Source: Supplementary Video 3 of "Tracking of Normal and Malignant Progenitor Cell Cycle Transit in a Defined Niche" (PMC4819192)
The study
The authors built a single lentiviral fluorescent cell cycle reporter, Fucci2BL, and use it to follow live human blood progenitors, normal or from chronic myeloid leukemia (CML), cultured on a supportive stromal layer.

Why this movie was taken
It films CD34+ progenitors from chronic phase CML, transduced with Fucci2BL and plated on irradiated, adherent SL/M2 stromal cells; a separate movie shows normal progenitors. The reporter gives mCherry-hCdt1(30/120), red in G1 (G0 is not separable from G1), and mVenus-hGem(1/110), green in S/G2/M; cells with both (yellow) are read as G1/S. Four panels: top left, merge of channels 1, 2 and 3; top right, channel 1 (green); bottom left, channel 2 (red); bottom right, channel 3 (phase contrast). Confocal time-lapse with a 10x objective, one image every 15 min, for over 30 h according to the methods; no clock is printed. Scale bar 50 µm.

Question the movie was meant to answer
How do the reporter colours of individual CML progenitors on the stroma behave over time, and what does this say about their passage through the cell cycle?

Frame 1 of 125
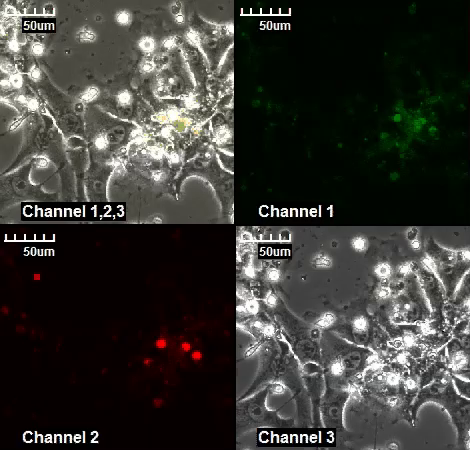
CD34+ progenitors from chronic phase CML sit on a supporting niche of SL/M2 stroma, mouse fibroblast lines commonly engineered to secrete human cytokines such as SCF, IL-3 and G-CSF. Irradiation stops the stroma from dividing but leaves it alive: its cells are spread flat, with large nuclei and long processes. The small, round, phase-bright cells scattered over them, and some in one granular cluster, are probably the progenitors, with some dying cells and debris among them.

Fucci2BL reads out two opposing ubiquitin ligases. SCF-Skp2 destroys the Cdt1 fragment once S phase starts, so mCherry builds up in G1. APC/C-Cdh1 destroys the geminin fragment from late mitosis through G1, so mVenus builds up in S/G2/M. The experiment asks whether BCR-ABL-driven progenitors exchange one for the other on the niche, or stay put.

At the start, three cells in the cluster hold strong mCherry-hCdt1 and a fourth, lying well apart, somewhat less. Each of the three overlaps a weak, cell-sized mVenus-hGem spot, which may mean G1/S; but they lie in granular material and none matches a phase-bright cell, so autofluorescence of dying cells could contribute. The fourth is round, phase-bright and without mVenus, fitting G1 or G0. Most round cells show little of either reporter, so they may be untransduced, weakly expressing or newly divided.

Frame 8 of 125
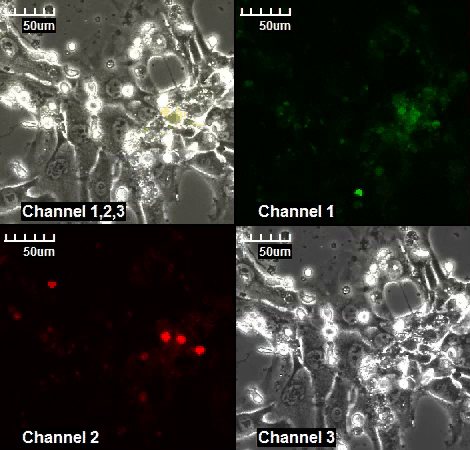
About 1 h 45 min in, the mCherry-bearing progenitors have not crossed fully into S phase: the three bright cells in the cluster and the one lying apart keep strong mCherry-hCdt1, so Skp2-driven destruction has not visibly begun. The three shift less than 10 µm, though two draw closer together, as if held by the cluster, while other round cells roam between frames. Their weak mVenus spots persist alongside the mCherry, so by the authors' criterion they may be at G1/S rather than plain G1, unless autofluorescence or bleed-through supplies the signal.

A cell in S/G2/M enters the scene below the cluster within the first 15 minutes, with strong mVenus-hGem and little mCherry. It appears at full brightness within one interval, so it probably migrated in rather than synthesising geminin on the spot.

The irradiated stroma remains motile: its cells retract to open a gap above the cluster, which then narrows slightly, while another gap closes at the opposite side.

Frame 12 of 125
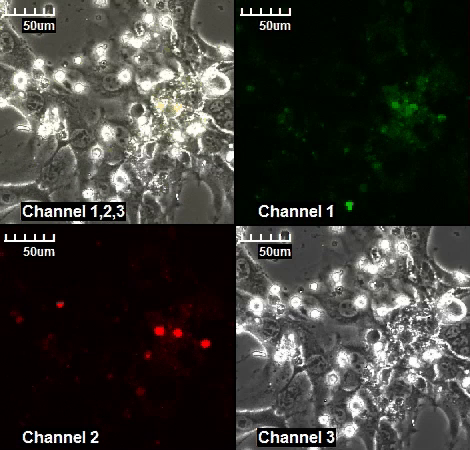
About 2 h 45 min in, the marked progenitors keep their cell cycle state while changing position. The three cluster cells still hold strong mCherry-hCdt1 with no clear trend in weak mVenus-hGem, so none commits visibly to S phase. An hour is short against a G1 of many hours, so this need not mean arrest.

Their mVenus spots shift together with the mCherry, making stationary debris an unlikely source. The fourth, somewhat dimmer mCherry cell shows no matching mVenus and fits plain G1/G0; bleed-through is less likely, but not excluded.

That cell crawls steadily about 20 µm, and the mVenus-bright S/G2/M cell, a round progenitor-like cell, moves roughly 15 µm without dividing. Correcting my last note, the cluster does not hold its three cells tightly: the outermost moves nearly 10 µm farther from its neighbour.

Stromal cells close the gap above the cluster within about 45 minutes, probably by actin-driven spreading, which may carry attached progenitors along.

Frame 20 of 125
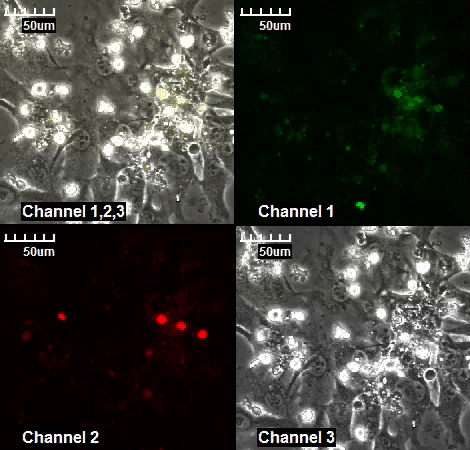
About 4 h 45 min in, no marked progenitor has visibly changed cell cycle state. The three cluster cells retain strong mCherry-hCdt1, so Skp2-driven destruction still has not taken hold, and the mVenus-bright S/G2/M cell has kept its geminin fragment for some 4.5 h without dividing. Both fit slow transit as well as arrest.

The three cluster cells shift about 10 µm in the same direction as the granular mass around them, so moving stroma is probably carrying them; the outermost also comes back toward its neighbour. This tempers my last note: debris carried along with them would also keep pace with their mCherry, so co-movement supports the G1/S reading only weakly. The fourth mCherry cell and the mVenus-bright cell wander back and forth, while many unmarked round cells relocate much farther between frames.

Stromal cells meanwhile extend processes and spread across much of the open area opposite the cluster, remodelling the niche without needing to divide.

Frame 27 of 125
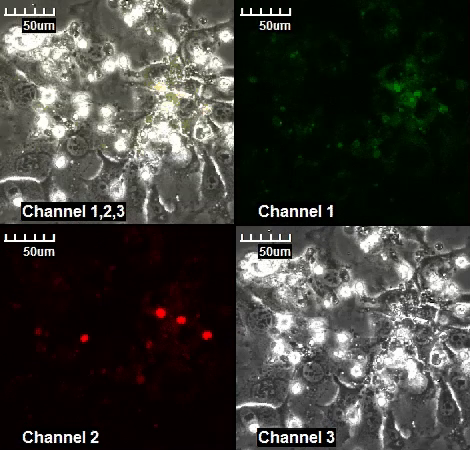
The only cell marked as S/G2/M drops out of view, probably by migrating away: it keeps strong mVenus-hGem through about 6 h 15 min, moving toward the cluster in its last half hour, and 15 minutes later has no bright counterpart. In its last view it has turned from phase-bright to a phase-dark pocket with a bright rim, about 30 µm from the field edge, as if squeezed against or beneath the stroma. Mitotic exit, when APC/C destroys the geminin fragment, fits less well. A dividing cell should be round and phase-bright, and in the companion movie of normal progenitors two dividing cells each leave a visible pair of mVenus spots that fade over 30 to 45 minutes. No such pair appears here, and unmarked round cells cover comparable distances between frames.

The three cluster cells keep strong mCherry-hCdt1 and faint overlapping mVenus, so S-phase entry remains unseen after 6.5 h; the outermost drifts away again by several micrometres. The fourth mCherry cell now travels about 30 µm toward the cluster, more persistent than its earlier wandering, showing that G1/G0 cells remain motile.

Stromal edges below the cluster become thin and phase-bright, probably as those cells pull back.

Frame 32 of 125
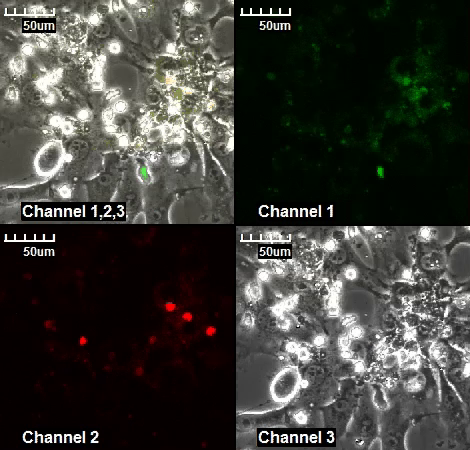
An S/G2/M cell crosses the niche by fast crawling. A cell with strong mVenus-hGem and little mCherry enters from below the cluster at about 7 h 15 min, then covers some 20 and 35 µm in two successive intervals, becoming elongated on the way. That is over 1 µm per minute, in the range of amoeboid migration. It could be the cell lost earlier or another one; either way, it shows marked cells can cross the field edge between frames, which weakens the mitotic exit reading.

The mCherry cells stay as they were at 7 h 45 min: the cluster trio keeps strong mCherry-hCdt1 and shifts 5 to 10 µm the same way, while the fourth cell has stopped its trek.

The stroma opens smooth gaps beside the cluster and at the opposite side, where a thick, phase-bright rim curls into a ring, probably a cell retracting under tension. Round cells briefly line the nearer gap in a chain, perhaps following its edge.

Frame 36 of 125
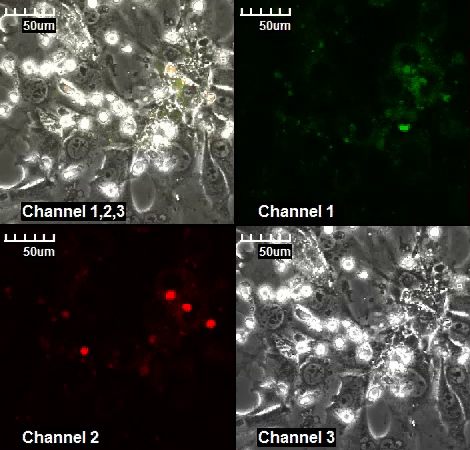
The S/G2/M cell reaches the lower edge of the cluster and slows there without dividing. After one more step of over 25 µm, it takes shorter ones that include a reversal, and by 8 h 45 min it is still a single elongated cell with strong mVenus-hGem. APC/C has therefore not yet destroyed its geminin fragment. It may be adhering to the crowded stroma or simply be hemmed in.

A dimmer mCherry cell crawls steadily about 20 µm toward the cluster, and a faint mCherry spot now lies in an elongated phase-bright cell. It could be early in G1 or expressing the reporter weakly. The trio keeps its strong mCherry-hCdt1 and drifts together again by roughly 10 µm, so S-phase entry remains unseen.

Stromal cells largely close the gap beside the cluster, the curled ring collapses, and a smooth oval gap opens below. Round cells now line up where no gap is evident, weakening my suggestion that they follow its edge.

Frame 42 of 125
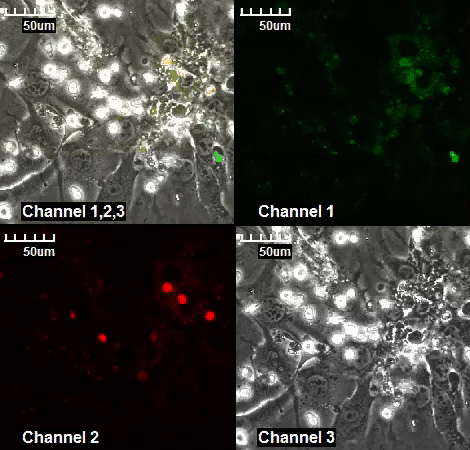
The tracked S/G2/M cell leaves its stopping place and crawls along the cluster's lower margin without dividing. It covers about 20 and 17 µm in two intervals, doubles back, nearly stalls, then jumps some 30 µm by 10 h 15 min, so last note's slowing was only a pause. Strong mVenus-hGem has persisted for 3 h of tracking, consistent with an ongoing S/G2. The cell now looks phase-dark with a bright rim and its signal is irregular or two-lobed; probably it is squeezing against or beneath the stroma, deforming its nucleus, since no daughters separate.

The fourth mCherry cell, round and phase-bright, resumes crawling about 20 µm toward the cluster. The trio keeps strong mCherry-hCdt1 and faint mVenus, again without S-phase entry, and shifts 8 µm together. Two stromal nuclei meanwhile move apart, favouring stromal remodelling over stage drift.

Stromal cells quickly fill the oval gap, while another pulls into a spindle with a long tail, probably by contractile retraction.

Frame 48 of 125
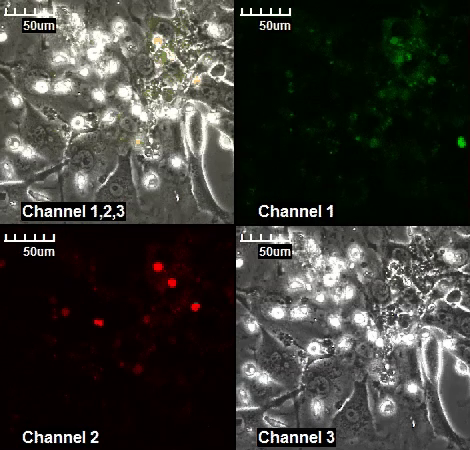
The stroma tears open below the cluster, and its recoil probably pulls the niche along with the cells it carries. Between 11 h and 11 h 45 min, stromal cells there draw back into spindles with thick, phase-bright edges, leaving a gap about 100 µm long. Such speed suggests that contractile tension overcame adhesion. The mCherry trio shifts roughly 20 µm away from the gap, faster as it widens, while nearby stromal nuclei barely move, so this is not stage drift.

The S/G2/M cell makes two moves of about 20 µm, then lingers where the gap opens. It ends there as a single phase-bright oval with strong mVenus-hGem, no longer dark or irregular. This supports squeezing against or beneath stroma rather than division, since 4.5 h of tracking has yielded no daughters; it could instead be rounding before mitosis.

The trio and the fourth mCherry cell retain mCherry-hCdt1, so even this displacement brings no visible S-phase entry.

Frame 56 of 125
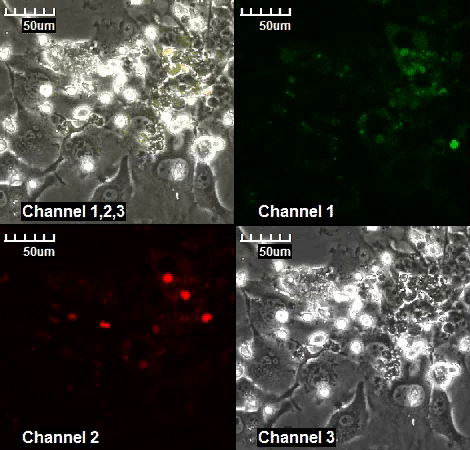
The S/G2/M cell gives up long-distance crawling and stays at a contracting stromal cell without dividing. By 13 h 45 min it has spent most of two hours circling within about 20 µm, alternately elongated and round, with strong mVenus-hGem throughout. That makes the pre-mitotic rounding I suggested last time unlikely: 6.5 h of tracking has produced no daughters.

The stromal spindle beside it collapses within about 45 minutes into a large, phase-bright body, and neighbouring stroma then covers most of the gap. Detachment under tension fits, though death could also explain it. Meanwhile a new gap, roughly 80 µm wide, opens on the opposite side. The mCherry trio reverses and drifts steadily about 15 µm back toward the old gap, probably because tension across the sheet has shifted.

The trio keeps strong mCherry-hCdt1 and overlapping weak mVenus, without S-phase entry. Diffuse signal in both channels now outlines dark stromal nuclei; since both reporters are normally nuclear, this is probably autofluorescence, leaving G1/S uncertain.

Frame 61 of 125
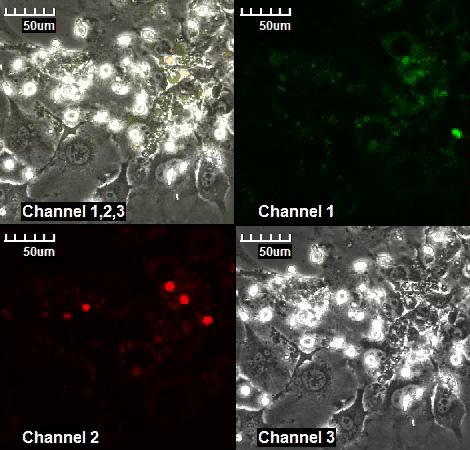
The fourth mCherry cell reverses course while staying in G1/G0, showing that its approach to the cluster was not lasting commitment to that site. It lingers for about 45 minutes, then crawls some 25 µm away in the next half hour, rounding up as it goes but keeping strong mCherry-hCdt1.

The S/G2/M cell also stays undivided. It shuffles locally, then jumps about 20 µm back, ending as a single, slightly elongated cell at 15 h. Nearly 8 h of tracking with high mVenus-hGem is still within the range of an ordinary S/G2, so it does not establish arrest. The trio retains mCherry-hCdt1 and closes up by several micrometres, again without visible S-phase entry.

The rounded stromal body near the S/G2/M cell loses its compact, phase-bright form, perhaps by respreading or moving off, so death remains unproven. A large stromal cell below the cluster spreads a broad, smooth lamella, while unmarked round cells disperse toward the opposite gap.

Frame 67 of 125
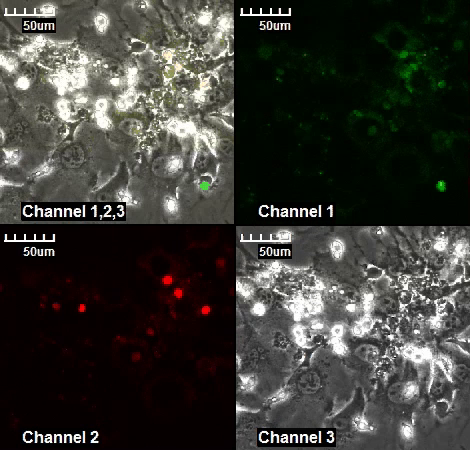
The S/G2/M cell crawls out of the field rather than dividing in view. Still holding strong mVenus-hGem, it reaches the field edge at about 15 h 30 min and is gone by 15 h 45 min. At 16 h 15 min a sliver of mVenus appears farther down that edge, and 15 minutes later a single bright round cell lies about 25 µm inside. This is probably the same cell returning, though identity is broken, so 8 h is the limit of continuous tracking. The episode supports migration as the cause of the earlier disappearance at 6.5 h. The cell now sits in a phase-dark pocket with a bright rim, probably squeezed against or beneath stroma.

The fourth mCherry cell stops making headway, stretching and rounding as it moves back and forth over about 12 µm, while its dimmer neighbour moves about 15 µm away. The trio drifts together 6 to 10 µm with strong mCherry-hCdt1, so S-phase entry remains unseen.

Stromal cells at the cluster's lower margin pull into a fan of thin, phase-bright processes, probably by retraction under tension.

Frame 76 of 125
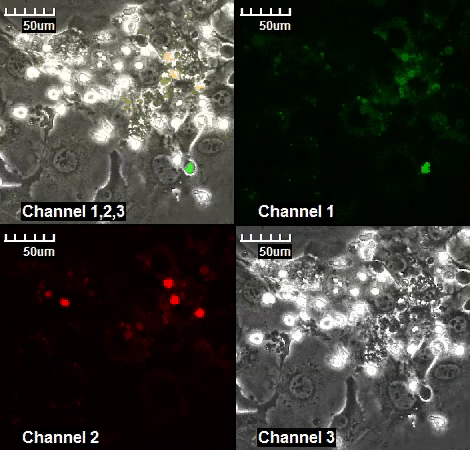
The S/G2/M cell keeps patrolling its patch of niche without dividing. It slips back to the field edge by about 17 h 15 min, returns about 30 µm inward by 18 h, then slows as it reaches a stromal process. It ends there as a single cell with strong mVenus-hGem, its signal filling a phase-dark oval at the end of that process. Progenitors that crawl beneath stroma in other cultures also turn phase-dark, so it may be tucked under. If this is the cell first followed at 7 h 15 min, its geminin fragment has lasted 11.5 h, long enough to make slow S/G2 or arrest worth considering, though two breaks at the edge leave identity uncertain.

The fourth mCherry cell and its dimmer neighbour crawl roughly 15 µm the same way, away from the cluster. The trio shifts only 3 to 7 µm, and all retain mCherry-hCdt1, without visible S-phase entry.

The fan of stromal processes shortens and thins to the single long tail, consistent with contractile retraction, while round cells briefly arc around a smooth area and disperse.

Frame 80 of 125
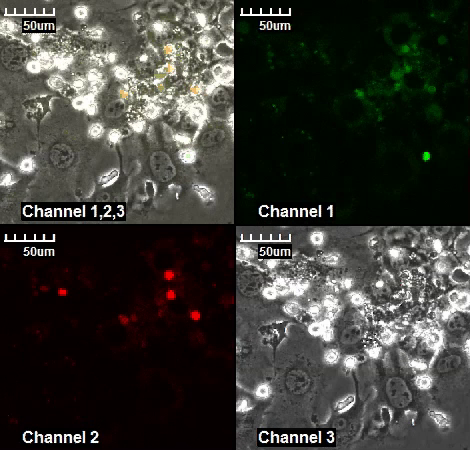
The S/G2/M cell probably emerges from beneath the stroma and rounds up. It lies in its phase-dark pocket until 19 h, then from 19 h 15 min it is a single phase-bright sphere, only about 12 µm from its earlier site at 19 h 45 min. Its strong mVenus-hGem, first elongated and then compact, occupies a spot smaller than the cell. Mitotic rounding is possible, but nuclear envelope breakdown would normally spread the reporter through the cytoplasm, and no daughters appear, so the geminin fragment evidently persists.

The dimmer neighbour of the fourth mCherry cell loses nearly half its signal between 19 h 15 min and 19 h 45 min. Skp2-driven destruction at S-phase entry could do this, but no mVenus rises in its place, so leaving the focal plane or dying is as likely. At the cluster's lower margin, a faint mCherry spot becomes more distinct and coincides with weak mVenus; it could be another G1/S cell, though autofluorescence remains plausible. The trio shifts only 5 to 8 µm and, like the fourth mCherry cell, retains strong mCherry-hCdt1.

Stromal edges below the cluster close a narrow cleft to a thin line between 19 h 15 min and 19 h 45 min, probably by lamellar spreading.

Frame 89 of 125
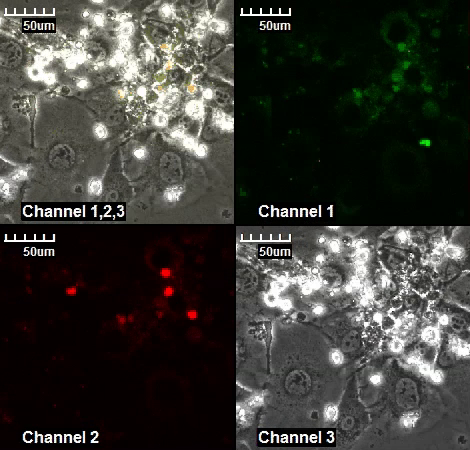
The S/G2/M cell resumes migrating without dividing, which makes the mitotic rounding I considered last time unlikely. It crawls about 17 µm toward the cluster by 21 h, then moves back and forth over several micrometres and ends among a row of phase-bright round cells. Its strong mVenus-hGem turns from compact to irregular and elongated, with no daughters separating. Mitosis usually takes about an hour, so a cell rounding to divide at 19 h 15 min should have finished by 22 h. If this is the cell first followed at 7 h 15 min, its geminin fragment has persisted nearly 15 h. In the companion movie one normal progenitor divides about 10 h after its mVenus nears full strength, so slow S/G2 or arrest gains some support.

The dimmer mCherry cell fades into background by about 20 h 30 min, and no bright mVenus replaces it by 22 h, so this is no clear reporter exchange. The trio moves only about 4 µm, while the fourth mCherry cell wanders toward the cluster, back, and forward again. All four keep strong mCherry-hCdt1.

Stromal cells below the cluster restore a smoother sheet, probably by respreading. Signal around one dark stromal nucleus is visible in both channels, reinforcing autofluorescence as a complication for the G1/S readings.

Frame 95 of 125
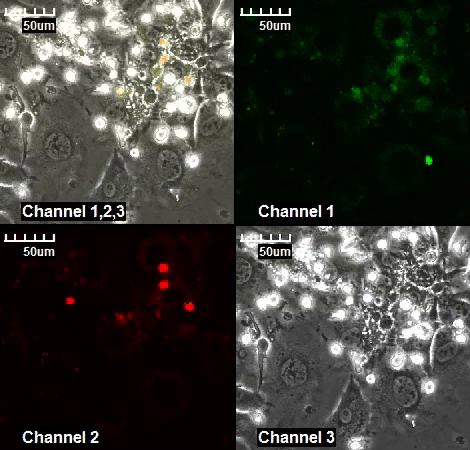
The S/G2/M cell migrates away from the cluster and then lingers, still without dividing. It leaves the row of round cells, covers most of about 18 µm by 22 h 45 min, then shifts only a few micrometres. At 23 h 30 min it is a single phase-bright round cell with strong mVenus-hGem. If it is the cell first followed at 7 h 15 min, APC/C has spared its geminin fragment for over 16 h.

The trio shifts 6 to 9 µm together and keeps strong mCherry-hCdt1. As unmarked round cells disperse, its signals lie over a granular, mostly phase-dark mass, where round, phase-bright progenitors are hard to match to them. They may be tucked beneath stroma, but dying or engulfed cells could also give stable two-channel signal, so their lack of progress need not mean living arrest. The fourth mCherry cell remains clearly phase-bright and moves about 10 µm.

A stromal edge beside the cluster becomes a thick, bright curve, probably through retraction, while a triangular lamella below appears briefly.

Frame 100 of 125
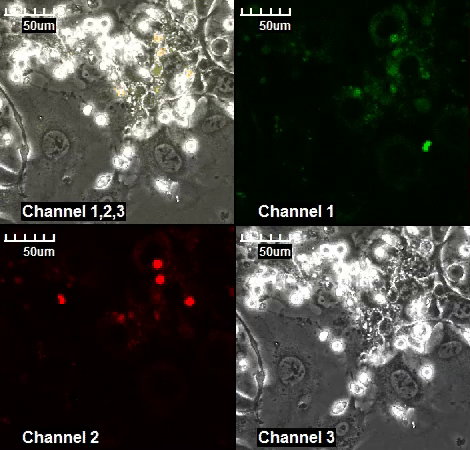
The S/G2/M cell deforms its nucleus while creeping about 14 µm toward the cluster, probably without dividing. From 24 h its strong mVenus-hGem is elongated or two-lobed, but phase contrast shows one bright cell throughout. Separating anaphase chromosomes would normally be followed within minutes by two daughters and falling geminin reporter; here neither follows by 24 h 45 min. A lobed or bent nucleus in a crawling cell is likelier, though movement during the scan could also distort it. If identity has held since 7 h 15 min, its geminin fragment has lasted 17.5 h.

The trio shifts 5 to 7 µm and the fourth mCherry cell crawls about 9 µm away from the cluster. All four keep strong mCherry-hCdt1, so S-phase entry remains unseen.

The triangular lamella below the cluster gives way to a curved gap edge that fades by 24 h 45 min, probably through respreading. The long-tailed stromal cell's round body slides along its tail and flattens into a thin strand at another sheet edge, showing continued shape change without division.

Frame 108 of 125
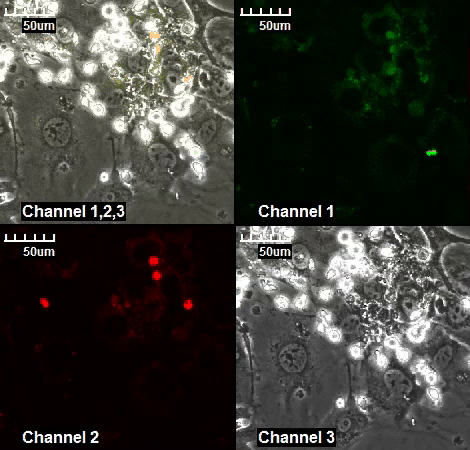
The S/G2/M cell stays undivided while an unmarked cell joins it. It moves only about 8 µm, and the elongated phase-bright cell below has come to touch it by 25 h 30 min, so this new pair is not two daughters; strong mVenus-hGem remains in one spot. If identity has held, its geminin fragment has lasted 19.5 h.

At the cluster's lower margin, the possible G1/S cell fades in both channels by 26 h 45 min. S-phase entry should raise mVenus-hGem as mCherry-hCdt1 falls, so autofluorescence or a focus change is likelier. The trio and the fourth mCherry cell, which crawls about 17 µm away, keep strong mCherry-hCdt1.

The crowd of round cells loosens, exposing stromal nuclei within the granular mass; some granules may therefore be stromal vesicles or engulfed debris. A large stromal cell shows a granule patch from 25 h 30 min that splits and mostly disperses, perhaps vesicle trafficking. Its curved edge, reopened by 25 h, gives way to a thin line at 26 h 45 min, so the earlier closure was temporary.

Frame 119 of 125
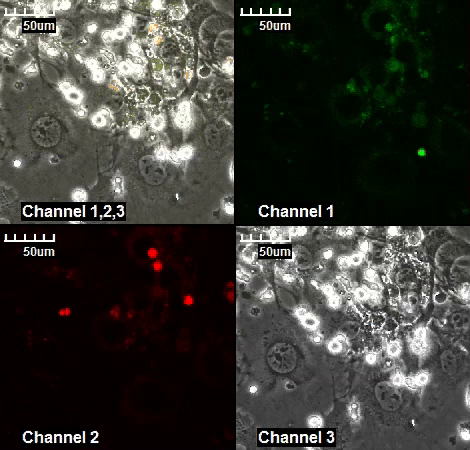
The fourth mCherry cell crawls about 20 µm toward the cluster, and its nucleus probably bends or becomes lobed as it moves. From 28 h 30 min its strong mCherry-hCdt1 is often elongated or split in two within a phase-bright cell. Division is unlikely, because a dividing cell should first have passed through a high-mVenus phase; differentiation toward segmented nuclei or movement during the scan could also explain the shape.

A moderately mCherry-positive cell, or a close pair, reaches the field edge beside the cluster between 29 h and 29 h 30 min as two spots about 12 µm apart, probably in G1/G0 and migrating in. At the cluster's lower margin, the faded possible G1/S spot regains signal in both channels by 29 h, which fits a focus change rather than passage into S phase. The S/G2/M cell moves only about 10 µm while its unmarked neighbours change, and keeps strong mVenus-hGem in one spot. If identity has held, its geminin fragment has lasted over 22 h, favouring arrest or very slow S/G2. The trio again shows no S-phase entry.

Stromal cells keep remodelling: nuclei below the cluster shift 10 to 15 µm while the upper two trio cells move the opposite way, and a dark process now runs along the granular mass.

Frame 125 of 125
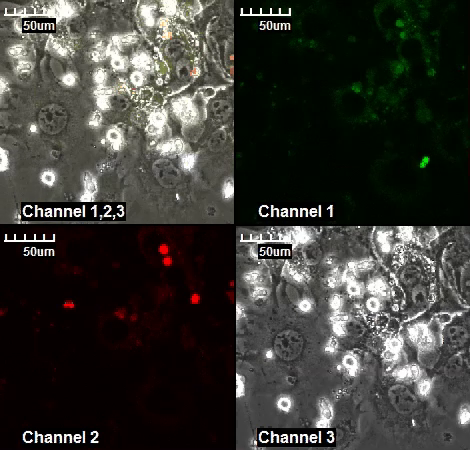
The film ends at about 31 h with no marked progenitor seen exchanging one reporter for the other. The S/G2/M cell creeps about 10 µm, and its strong mVenus-hGem alternates between compact and two-lobed within one phase-bright cell, so the geminin fragment persists without division. If identity held since 7 h 15 min, that is nearly 24 h, favouring arrest or a very slow S/G2. The fourth mCherry cell has slowly brightened, roughly 1.5-fold since the start, so Cdt1 fragment probably kept accumulating through a prolonged G1 or G0; in mouse immune cells, high Cdt1 signal marks quiescent G0 rather than cycling G1 (PMC3774768). The trio also stays bright, but its display is near its limit, and its viability and G1/S reading remain doubtful. Few cells are followed, so this does not describe the whole CML population.

The fourth cell's signal turns compact, then irregular again, so reversible bending or scan distortion is likelier than the nuclear segmentation I suggested.

Stromal nuclei and the trio shift roughly 7 to 15 µm, sharing a sideways component but diverging otherwise, so the sheet deforms rather than the whole view drifting. Beside the cluster, stromal borders become thick and phase-bright, probably by retraction, while a neighbouring bright body spreads a flatter flap.

